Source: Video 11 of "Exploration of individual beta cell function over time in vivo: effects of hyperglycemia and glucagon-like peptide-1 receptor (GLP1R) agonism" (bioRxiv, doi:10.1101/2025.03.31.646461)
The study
The authors graft mouse pancreatic islets into the anterior chamber of the eye of living mice, image calcium in individual beta cells through the eye under isoflurane anaesthesia, and return to the same cells over days, in healthy hosts and in models of type 2 diabetes.

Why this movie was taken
It is the third session (day 7, after days 0 and 1) on one islet in a wild-type host fed a high-fat-high-sucrose (HFHS) diet, 21 weeks after grafting. Donor beta cells express the calcium sensor GCaMP6f (green, brighter when calcium rises). Some cells carry spontaneously activated PA-mCherry (apparently the magenta), used as landmarks to find the same plane again. Single panel, one confocal plane; stated acquisition 3 frames per second, with poor or motion-blurred frames removed, so follow the printed clock (0 to 698.25 s). Scale bar 25 µm.

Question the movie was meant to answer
How does calcium activity in the beta cells behave across this islet over time, where does it change, and how far does any change extend?

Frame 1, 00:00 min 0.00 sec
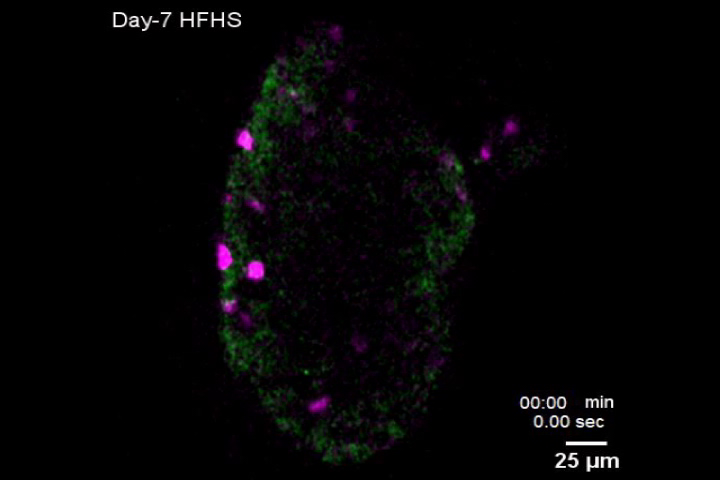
The beta cells in this grafted islet are at low calcium as the recording opens. GCaMP6f is dim and fairly even around the rim, somewhat stronger in one shoulder of the islet, and no cell or group stands out as firing. A single frame cannot tell a silent islet from one caught between pulses.

The islet, roughly 150 by 270 µm in this plane, lives on the iris, where in such grafts host vessels and nerves grow in and expose it to the animal's own blood glucose. In beta cells generally, glucose metabolism raises ATP, closes KATP channels and depolarises the membrane; voltage-gated calcium channels open, and the calcium that enters triggers insulin release. Gap junctions of connexin 36 pass depolarisation between neighbours, so calcium can rise as waves or islet-wide pulses. Weeks of HFHS feeding may strain this coupling, and the session asks which cells still respond and how far their activity spreads.

The scattered PA-mCherry cells identify position, not activity. The dark interior should not be read as inactive: light is probably lost through overlying tissue there, though absent or weakly expressing cells could contribute. A small satellite with two mCherry cells and faint GCaMP6f lies just outside the main islet.

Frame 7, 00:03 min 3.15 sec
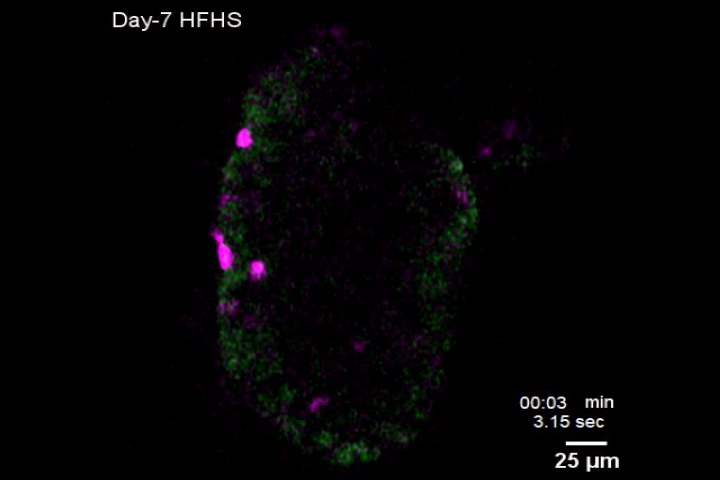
The beta cells stay at low calcium over these 3 seconds, with no cell flashing and no front of raised calcium crossing the rim. GCaMP6f does weaken in the shoulder that was strongest at the start, but this is probably not calcium falling. The PA-mCherry landmarks, which do not report calcium, change too: several faint ones in the same region and both satellite cells dim, while the bright cell on the flank gains a neighbouring piece of signal. The optical plane has therefore probably slipped by a few micrometres, as breathing or eye movement can cause, so slightly different cell slices are being sampled.

In other islets, coupled calcium waves travel at tens of micrometres per second or faster, so one starting here should have covered much of this islet by now. The quiet shows only that none began in this window; slow oscillations, with minutes between pulses, remain possible.

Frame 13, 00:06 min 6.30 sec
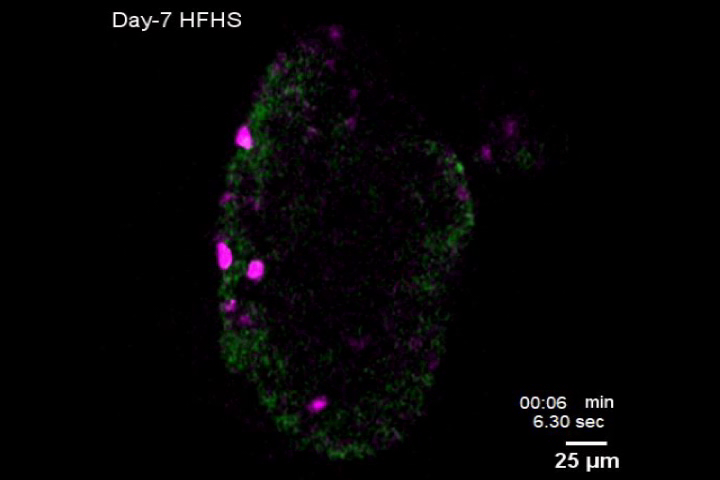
The beta cells remain at low calcium through the first 6 seconds, with no cell flashing and no wave travelling along the rim. GCaMP6f looks slightly firmer in the shoulder beside the uppermost bright landmark cell and in a patch of the same flank below the paired landmarks. PA-mCherry, which does not follow calcium, shifts at the same time: the satellite cells and the landmark near the lower pole brighten, faint cells reappear near the upper pole, and the extra piece beside the flank cell largely disappears.

This reversal supports the earlier reading that the optical plane slipped, and suggests it has moved back toward its starting depth, probably with breathing or eye movement. The flank patch could still hide a small local rise, but that would need to persist or spread while the landmarks stay steady. So far, the islet gives no sign of either coordinated or single-cell firing.

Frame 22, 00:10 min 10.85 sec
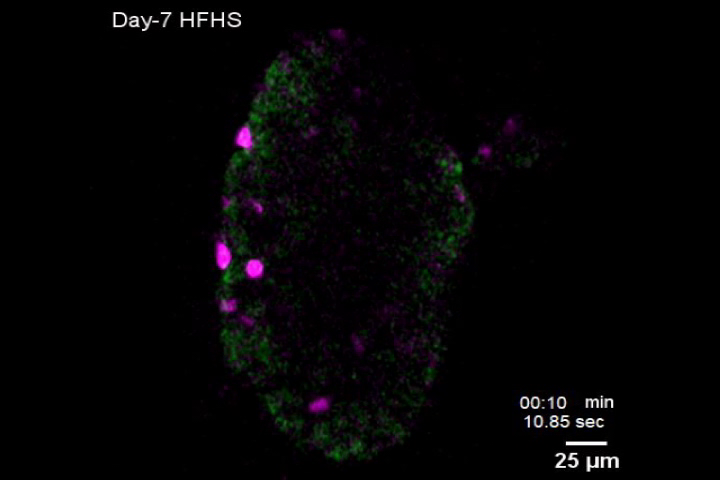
The beta cells stay at low calcium through nearly 11 seconds, with no cell firing and no wave passing between neighbours. The patch on the flank below the paired landmarks, left open earlier as a possible local rise, stays about as bright and does not recruit the cells around it. It therefore more likely reflects cells with more GCaMP6f, a slightly higher resting calcium or a better-placed slice than a calcium pulse.

The upper shoulder ends a little fuller in GCaMP6f, but the PA-mCherry satellite cells also fade and partly return within these few seconds, so changing depth can explain it. This makes the earlier single slip and return look more like a repeated wobble, probably from breathing, and only a rise that outlasts it would count as calcium.

The lack of firing does not show that HFHS feeding has uncoupled the cells: if the islet is between slow pulses, intact gap junctions would also help hold neighbours quiet together.

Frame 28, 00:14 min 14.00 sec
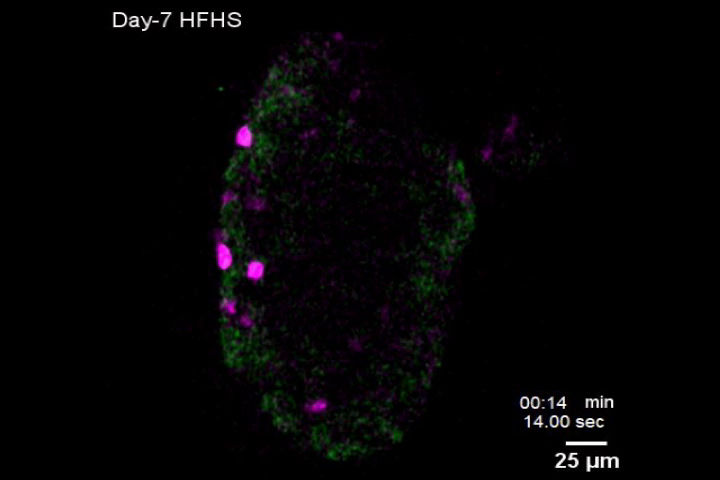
The beta cells are still at low calcium at 14 seconds, with no cell firing and no wave moving through the rim. The fuller GCaMP6f in the upper shoulder has faded again, so it fails the test of outlasting the wobble and was probably not a calcium rise. The flank patch below the paired landmarks also persists at about the same strength. It narrows toward the islet edge without brightening or recruiting its neighbours, which again suits a resting difference between cells better than a pulse.

GCaMP6f near the lower pole looks a little thinner too, but the PA-mCherry landmark there shrinks, the satellite cells change outline and a faint inner landmark fades and returns more diffusely. These small GCaMP6f differences therefore probably reflect shifting cell slices, and they cannot be read as falling calcium. A brief, weak event in a single cell could still be lost in this noise.

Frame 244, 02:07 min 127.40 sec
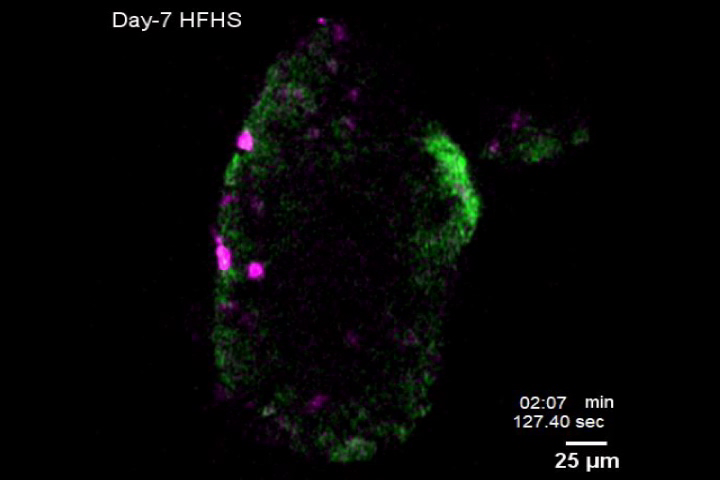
The beta cells have left their quiet state and now fire rhythmically, about every 11–12 seconds. The first sign is a weak rise in the lobe facing the satellite, near 72–74 seconds, while the rest of the rim stays low. From 85 seconds the pulses reach much of the islet: the lobe rises first, the opposite flank and upper shoulder follow within about 2 seconds, and the lower pole comes a second or two later. The plane shifts during the first two such pulses, but the shoulder is still bright at 102 seconds with landmarks close to their resting arrangement, so this is calcium. In the pulse near 109–113 seconds the lobe again leads, and strongly.

The flank fires once more near 122–124 seconds and is already low. The lobe, which was dim at 118 seconds, has been bright in most frames since 119.7, its outline changing with depth, and it is the brightest region now.

Bursts of membrane depolarisation probably open calcium channels, and gap junctions share them, so most of the rim follows each pulse. The shift from a lone lobe response to near islet-wide firing suggests rising excitability, though neither its trigger nor any HFHS effect is visible here. The satellite also brightens from about 88 seconds, but depth may contribute.

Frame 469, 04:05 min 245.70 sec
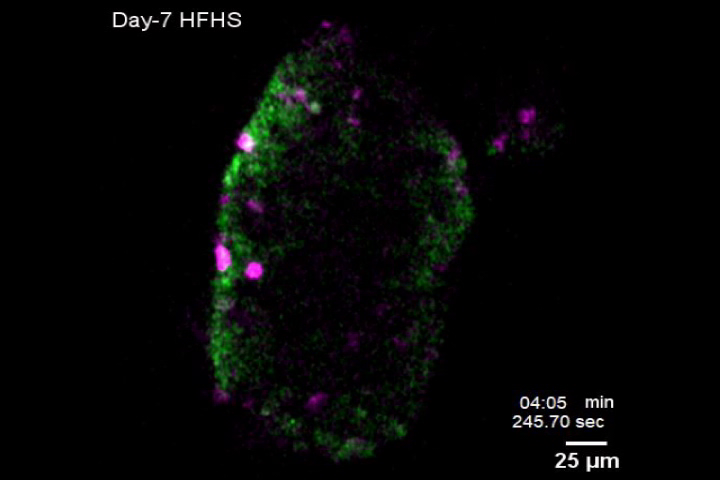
The islet's beta cells have slid from nearly shared pulses into staggered ones. Between about 130 and 180 seconds the flank, upper shoulder, lobe and lower pole rose in every cycle, 11–12 seconds apart, with the lobe starting within about 2 seconds of the flank. The cycle then slowed to 15–18 seconds, and the lobe, which had led slightly, came to trail the flank by about 3 seconds near 193, 6–7 near 210 and 7–8 near 227. The lobe's pulse at 234–238 seconds is therefore probably the late partner of the flank pulse at 227–230. The flank now fires again from 242, starting near mid-flank, and its upper shoulder follows about 1.5 seconds later, while the lobe stays low.

Steady landmarks at 241–243 seconds make the flank rise convincing. Two PA-mCherry cells on the flank gain GCaMP6f signal with their neighbours, so they probably share the pulse.

The later shoulder suggests that gap junctions carry depolarisation along the flank, at tens of micrometres per second. The growing lobe delay suggests that the link between the sides is weak enough for them to drift apart, because coupling has fallen or because the lobe recovers more slowly. Neither can be pinned on HFHS feeding here.

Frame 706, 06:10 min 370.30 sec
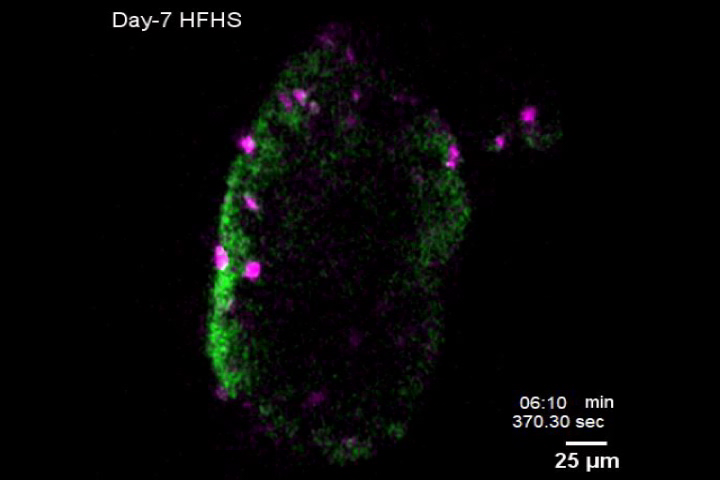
The beta cells now carry a travelling calcium wave up the flank, and its lower part launches the latest pulses. After 246 seconds the flank slowed further, to about 22 seconds between pulses at its longest (260–282), then sped up again to 12–14. The lobe facing the satellite did not answer the pulse at 282 but has followed each one since 299, about 2–3.5 seconds behind the flank.

The lower flank is high at 356.3 seconds. The rise moves up through the mid-flank landmark cells by 357.7 and into the upper shoulder by 359.5–361, roughly 50–80 µm per second, similar to beta-cell waves in mouse pancreas slices (PMC3855743). The lobe fires by 360.9, is still high at 364 after the flank has dropped, and is low by 367. Now the lower flank fires again, about 14 seconds later. PA-mCherry landmarks at 356, 364 and 370 seconds match well, so depth does not explain this alternation. Earlier pulses, as at 260 and 299, began nearer mid-flank, so the launch site is not fixed.

Gap junctions probably relay depolarisation around the upper pole or through cells outside this plane, while potassium currents may end each pulse. The lower pole barely joins the 356-second wave, though it rose clearly at 263 and 285 seconds. The satellite's rise near 367–369 seconds comes with little change in its landmarks and is one of several since 246, most of them out of step with the flank, so it is probably a real pulse with its own timing.

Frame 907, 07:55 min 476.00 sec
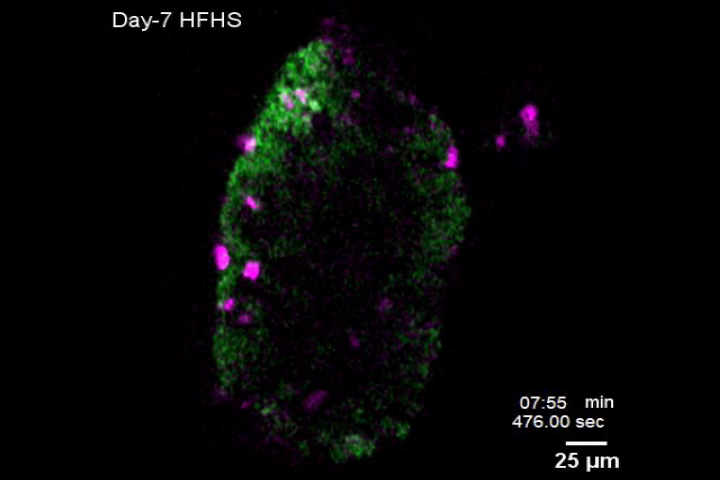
The beta cells still fire in both regions, but the lobe facing the satellite does not keep a fixed place behind the flank. Over the past 105 seconds the flank has pulsed every 12–17 seconds. The lobe trailed it by about 2 seconds at 373, then by 5 at 388 and 402, and by 9 at 418, rose almost together with it at 438, and has now fallen behind again, by 5 seconds at 459. This drifting delay looks less like a wave on a stable path than like two regions with slightly different rhythms.

The latest lobe pulse fills nearly the whole lobe by 460.3 seconds, with no clear upper-to-lower order, and is low by 466.6. The islet is quiet at 468 seconds, then the lower and middle flank fire by 471, and the rise climbs into the shoulder about 2 seconds later (roughly 70–80 µm per second) as the lower flank recovers behind it. Landmark cells on the flank gain GCaMP6f as it passes. At 397 and 409 seconds, by contrast, the lower flank rose about a second after the middle, so the starting point moves too.

The shoulder is still high at 476 seconds but the lobe has not yet fired, already more than 5 seconds behind. The lower pole's rise at 474, more than twofold with little landmark change, is probably real and just follows the flank. The satellite brightens at 463–465 seconds, after the lobe, but at 443–446 it pulsed a few seconds after a nearly simultaneous flank and lobe pulse, so it is not strictly tied to either.

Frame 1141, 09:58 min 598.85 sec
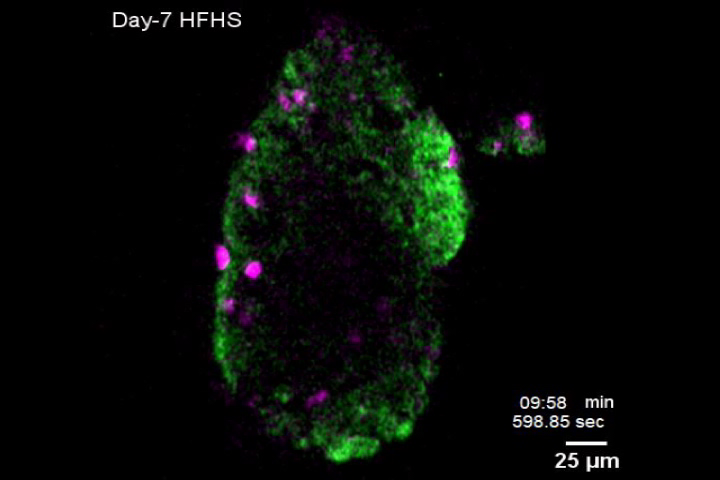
The beta cells are still cycling about two minutes later, and the handover between the islet's two sides has stretched and reset twice. The flank has fired about every 14 seconds and the lobe facing the satellite only about every 17–25. The lobe came about 8 seconds after the flank pulse at 471, did not fire at 488, followed by only 1–2 seconds at 503 and 521, then by 7 at 539 and about 10 at 556, let the 560 flank pulse go unanswered, and restarted 3 seconds behind at 576.

In the latest round the lower flank brightens by 586 seconds, and the rise reaches the upper shoulder about 2 seconds later, with landmark cells gaining GCaMP6f. The flank and shoulder are quiet by 594. Only then does the lobe begin to rise, near 596, about 10 seconds behind the flank, and it is strongly raised now.

Delays that lengthen and then skip a beat fit a slower lobe rhythm loosely coupled to a faster flank one. A conduction path that tires and periodically fails could give the same pattern, and cells outside this plane may carry it.

The lower pole is clearly raised with the lobe, several times above rest with only slightly changed landmarks, and its recent pulses at 569, 581 and 598 fell between flank pulses. The satellite rises with the lobe too. The lower flank's faint return, about 13 seconds on, probably begins another cycle. So the activity remains regional and staggered rather than islet-wide.

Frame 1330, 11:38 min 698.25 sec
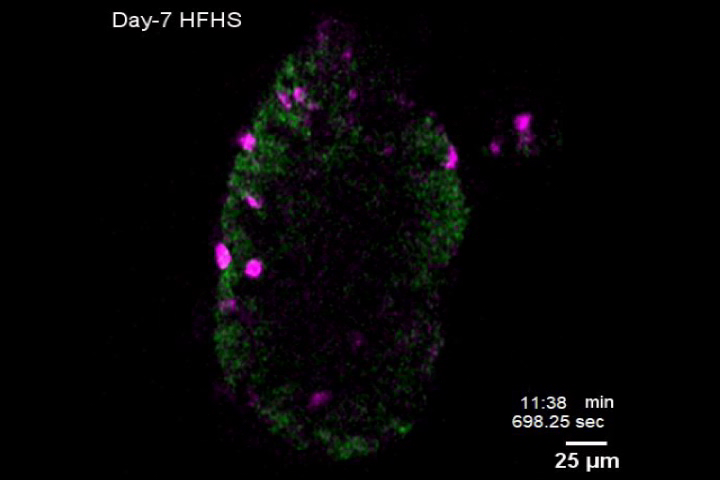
The beta cells end the recording between pulses, after the lobe facing the satellite has once more drifted behind the flank. Since 600 seconds the flank has pulsed every 14–17 seconds. The lobe rose with it at 615, then 3–4 seconds behind at 634, 650 and 665. The flank fires again at 675–679 seconds, and the lobe answers only at about 685, nearly 10 seconds late, after the flank has gone quiet. That rise starts along the lobe's outer edge around its landmark cell, fills inward by 689 and is nearly down by 692. The opposite flank starts its next pulse then, with no new lobe pulse beside it, and is high along almost its whole edge by 693.4. Deeper shoulder cells are bright at 695, and all are dim by 698. Landmarks stay largely steady, so this is calcium.

The lobe pulse sits about 10 seconds after one flank pulse and 7 before the next, so who leads depends on which pair is compared. Repeated lengthening of the delay again fits two weakly coupled oscillators, each synchronised internally by gap junctions. The shoulder begins a small rise at 687–690 with the lobe, before the rest of the flank, which hints at a link around the upper pole. The last flank pulse lights up almost together, so no one part is a fixed launch site.

The satellite's rise accompanies the lobe, as it did at 615, 634 and 650. The lower pole also pulses, near 680 and again, more weakly, at 694, each just after the flank.

Such staggering might smooth pulsatile insulin output, but this recording alone cannot attribute it to HFHS feeding.

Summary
The islet's beta cells begin quiet, then fire calcium pulses rhythmically to the end. In beta cells generally, glucose metabolism closes KATP channels, depolarisation opens calcium channels, and connexin 36 gap junctions share the depolarisation. The lobe facing the satellite stirs alone at 72–74 s. From 85 to about 180 s, pulses every 11–12 s involve the lobe, flank, upper shoulder and, slightly later, the lower pole. The cycle then slows, to 22 s at its longest near 270 s, and returns to about 14 s.

From about 190 s the two sides drift apart: I count 34 flank pulses but only 27 in the lobe. The lobe's delay grows over several cycles, up to about 10 s, then it skips a pulse and restarts close behind. Many flank pulses climb into the shoulder at roughly 50–90 µm per second, but the starting point varies and some light the whole flank at once. PA-mCherry landmarks show the plane moving, so I trust changes most when they hold steady. Two loosely coupled oscillators, each synchronised internally, fit best; intermittent conduction failure is an alternative.

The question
Beta cells change from quiet to recurrent pulses reaching several times the resting GCaMP6f signal in the flank, shoulder and lobe. Change extends to most of the visible rim in the early shared pulses. Later each pulse mainly fills its own region. Flank and lobe are then essentially uncorrelated at zero lag (r about 0), although parts of the flank stay tightly matched (0.83). The lower pole fires more weakly and not always with the flank.

In the companion recordings, this islet on day 0 fell from a high-calcium state to quiet, then pulsed with flank and lobe better matched (r about 0.65 after 220 s). On day 1 it showed no pulses. A chow-fed islet on day 7 pulsed together across its regions (r 0.75–0.96), mostly 25–30 s apart. This agrees with reduced coordination on HFHS, and connectivity also fell over weeks in HFHS-fed sham mice elsewhere (PMC8397709). With one islet per diet compared here, and planes and excitability that may differ, it is not proof. The dim interior and out-of-plane routes cannot be judged, and small single-cell events may be lost.

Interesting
1. The lobe's delay lengthens and then drops a beat, most clearly at 437–488, 503–560 and 615–692 s. This could mean different intrinsic rhythms with weak coupling, or a conduction path that tires. I am fairly sure of the pattern, not the cause. Fast volumetric imaging with phase analysis, or blocking gap junctions, would test it.

2. The satellite pulses with its own timing, about every 17 s late in the movie, without matching flashes in its landmarks. It follows the lobe most closely after 560 s (r about 0.6) and hardly before that in the middle of the movie. Hidden cell contact, nerves or independent firing could explain this. I am fairly confident it pulses, but not why. Deep stacks and ablation of any bridge would help.

3. The quiet first 70 s could reflect a pause between slow episodes, as on day 0, or blood glucose rising under isoflurane, which causes marked hyperglycaemia in mice after oral glucose (PMC4908499). This is a guess. Glucose monitoring during imaging, or a glucose clamp, would separate them.

